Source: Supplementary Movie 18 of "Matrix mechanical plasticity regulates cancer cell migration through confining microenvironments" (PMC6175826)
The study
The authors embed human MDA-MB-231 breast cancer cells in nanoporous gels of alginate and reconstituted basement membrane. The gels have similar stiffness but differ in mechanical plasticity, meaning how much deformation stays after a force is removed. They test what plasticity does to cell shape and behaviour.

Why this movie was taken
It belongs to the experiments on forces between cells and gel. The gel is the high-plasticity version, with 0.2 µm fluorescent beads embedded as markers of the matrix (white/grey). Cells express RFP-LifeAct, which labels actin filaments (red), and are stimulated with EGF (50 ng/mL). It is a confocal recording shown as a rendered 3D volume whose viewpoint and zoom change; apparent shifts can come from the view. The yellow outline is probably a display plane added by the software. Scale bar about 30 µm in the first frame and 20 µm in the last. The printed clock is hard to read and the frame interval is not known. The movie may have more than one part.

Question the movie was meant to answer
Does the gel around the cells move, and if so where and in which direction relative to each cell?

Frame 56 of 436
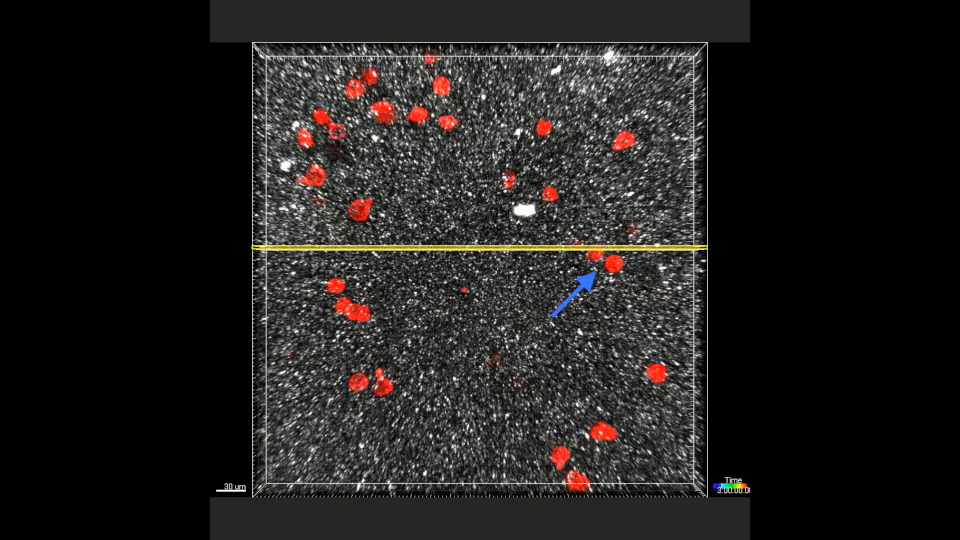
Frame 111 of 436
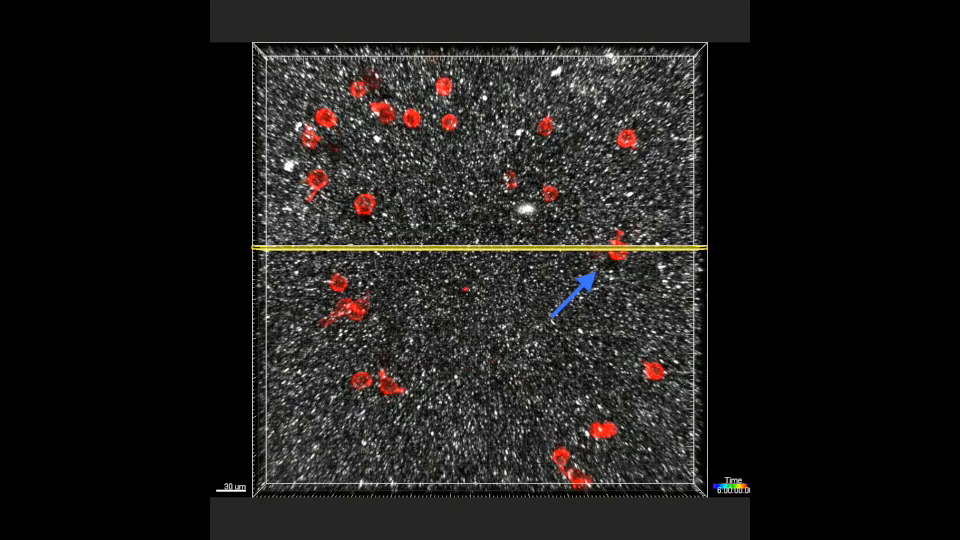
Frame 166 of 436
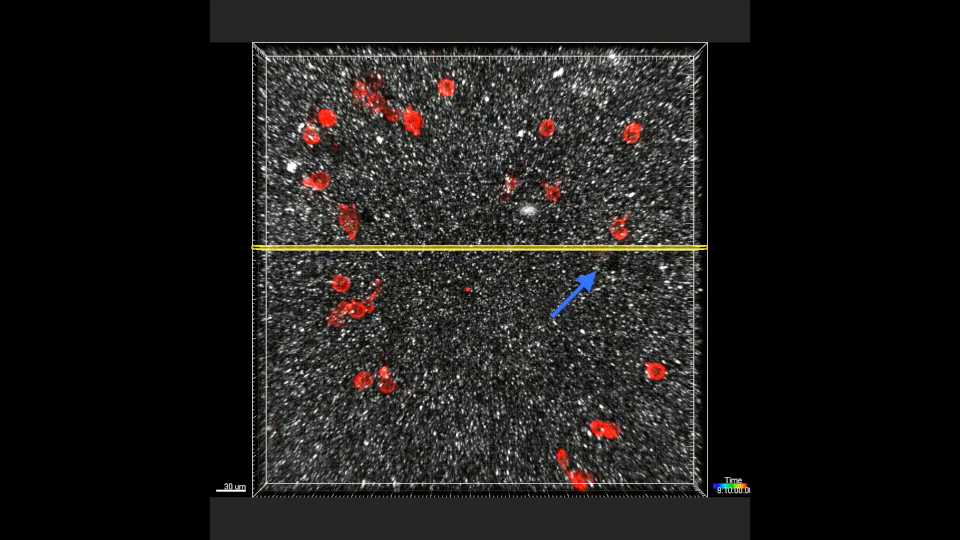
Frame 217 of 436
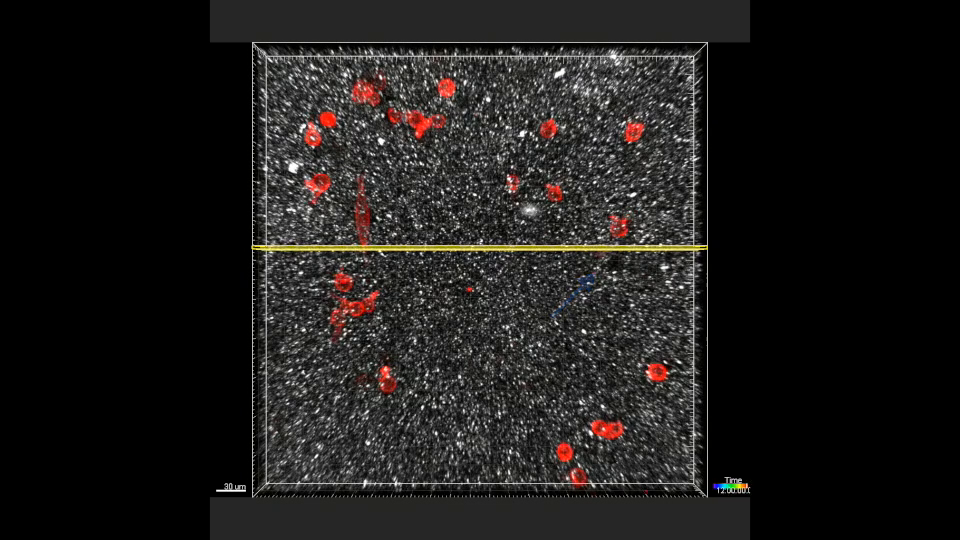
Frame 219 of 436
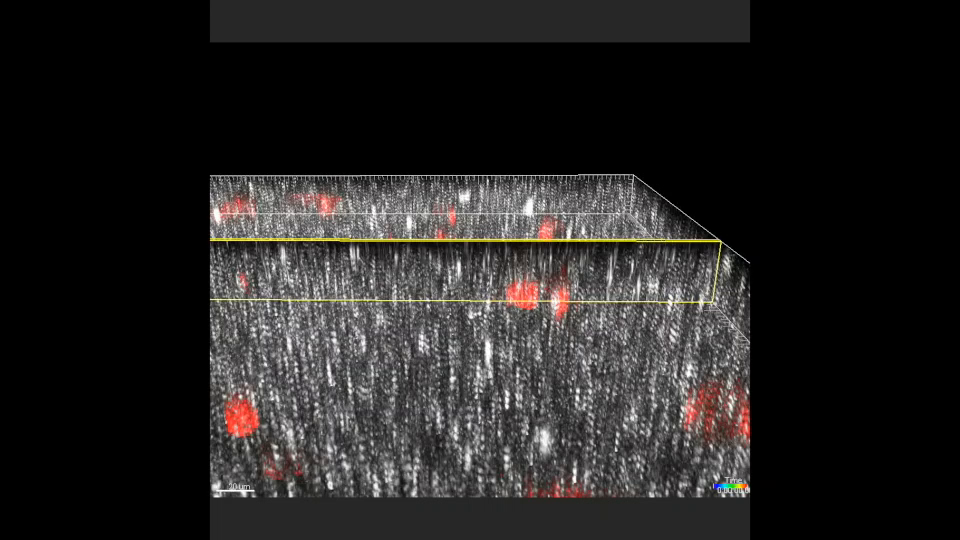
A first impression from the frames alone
A cell travels more than 30 µm with almost no detectable gel displacement and leaves an open cavity. The cell sends a narrow process ahead and its body follows. Nearby beads shift by at most about half a micrometre, and a bead-poor pocket stays open to 12:00. A cell far wider than the pores should push gel aside unless it enters an existing channel, degrades matrix locally, or opens gel mostly in depth. The contrast with the spindle cell suggests two ways of moving in one gel, one with low traction and one with high traction. The mode assignment is inference from one cell each.

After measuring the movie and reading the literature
Crawling cancer cell leaves its starting hole open
In one recording, a breast cancer cell crawled about 34 µm through a soft, mouldable gel and the hole where it had been sitting stayed open for about five hours; the gel beside it seems hardly to move, but this flattened 3D view could hide shifts of a few micrometres, and the paper itself shows this cell as an example of a cell opening a channel.

First, what could not be tested: how far the gel moved at the cell's own depth. The movie is a rendered volume in which beads at many depths overlap, and no other movie is described as having beads.

The arrowed breast cancer cell (one cell) withdraws a rear process, rounds up, sends a thin process forward and moves about 34 µm. A dark pocket stays behind it. That pocket lies where the cell sat at the start and is bead-poor from the first time points. It is the cell's mould, left unfilled for about five hours. This is not shown for cells in general: only 4 of 13 vacated sites remain bead-poor, from 2 cells. The other 9 were not clearly dark while occupied, so they say little; all 3 sites that were dark stayed low, although one partly recovered.

The claim of almost no gel movement does not stand as a null. After uneven drift of several micrometres is removed, gel beside the path shows residuals of about 0.2 µm, at most 0.43 µm. When I made only 35% of the signal move, true shifts of 1-3 px read as about 0.3 px, although shifts of the whole image were recovered well. Low traction cannot be inferred. Nor does the contrast with the spindle cell hold while the arrowed cell is moving; the spindle cell exceeds the field mainly early, when it retracts.

Was the path there already? A window I chose after seeing the path was at the 1st percentile. The whole path patch was at the 17.5th percentile, or the 20th when matched for distance to cells. Across the movie, 12 of 15 newly entered patches lean bead-poor, but only 1 of 15 strongly so. In the display plane, a window that follows the gel fell from about 0.84 of background at the start to about 0.4 after the cell passed. That fits opening during transit, but red cover at the start could mask a hole.

The source paper covers the event. The caption says the movie shows a channel opening by migration, the text calls such channels permanent, and Figure 4, Figure 5 and Supplementary Figure 9 show lasting channels and displacements of this size. The paper's inhibitor results argue against proteolysis as the main cause, but this was not tested in this movie.

So the travel and the pocket are real and published. The low-displacement reading is a limit of the projection, and two migration modes are not supported. Bead tracking in the original stacks would settle whether this cell opened its path.

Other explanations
1. Entry into an earlier bead-poor track, about 0.1. For: chosen box at about the 1st percentile; signal near (619,233) did not fall on entry (0.73 to 0.62-0.79); 12 of 15 newly entered patches below the distance-matched median; 4 of 16 below the 5th percentile before matching. Against: only 1 of 15 below the 5th percentile after matching for distance to cells, and it is not this cell; this cell's patch is at the 20th; XZ plane signal was 10-13th percentile at tp0 and fell by half later (masked by red). 

2. Local proteolysis, about 0.05 as main cause; untested in this movie, which has no inhibitor. Against: alginate is not protease-degradable and migration persists with inhibitors in the paper. 

3. Opening mostly in depth, or micrometre motion hidden by projection: compatible with the best explanation and not excluded. 

4. Two modes, low-traction arrowed cell versus high-traction spindle cell, about 0.02. One cell each. At tp30-45 the spindle surround is quieter (median 0.10, max 0.20 px) than the arrowed one. For: at tp3-14, while retracting, 37% of spindle patches exceed the field's 95th percentile, and at tp15-30 its maximum is 1.11 against 0.43 px. 

5. Pocket as bleaching or shadow: unlikely; local, persistent and on the vacated body.

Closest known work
Nearest, opened: PMC6175826, the source. Same gel, cell, movie, lasting channel and displacements of this size; it reads them as force-driven opening. What is left as new: only a measurement note that the pocket is the starting footprint and that the rendered projection under-reads bead motion. PMC10980809, opened at passages: cells in two-phase gels migrate along built-in interfaces, with bead displacement tracked; different gel and cells. Not opened, abstracts only: PMC11338266, bead displacement in preformed compliant channels; PMC9110550, invasion along ready-made collagen channels.

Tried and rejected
Tracking without drift correction lost vectors at the search limit over long intervals; replaced. The 1st-percentile path box was chosen after the fact and weakened on the whole path and distance-matched. The first XZ window did not follow the drift and read as ordinary at tp0 (62nd percentile); following the gel gave 10-13th. The general claim that vacated holes persist was narrowed: 4 of 13 sites, 2 cells. The spindle contrast did not hold while the arrowed cell was moving. Movies 1 and 4 cannot test bead motion.

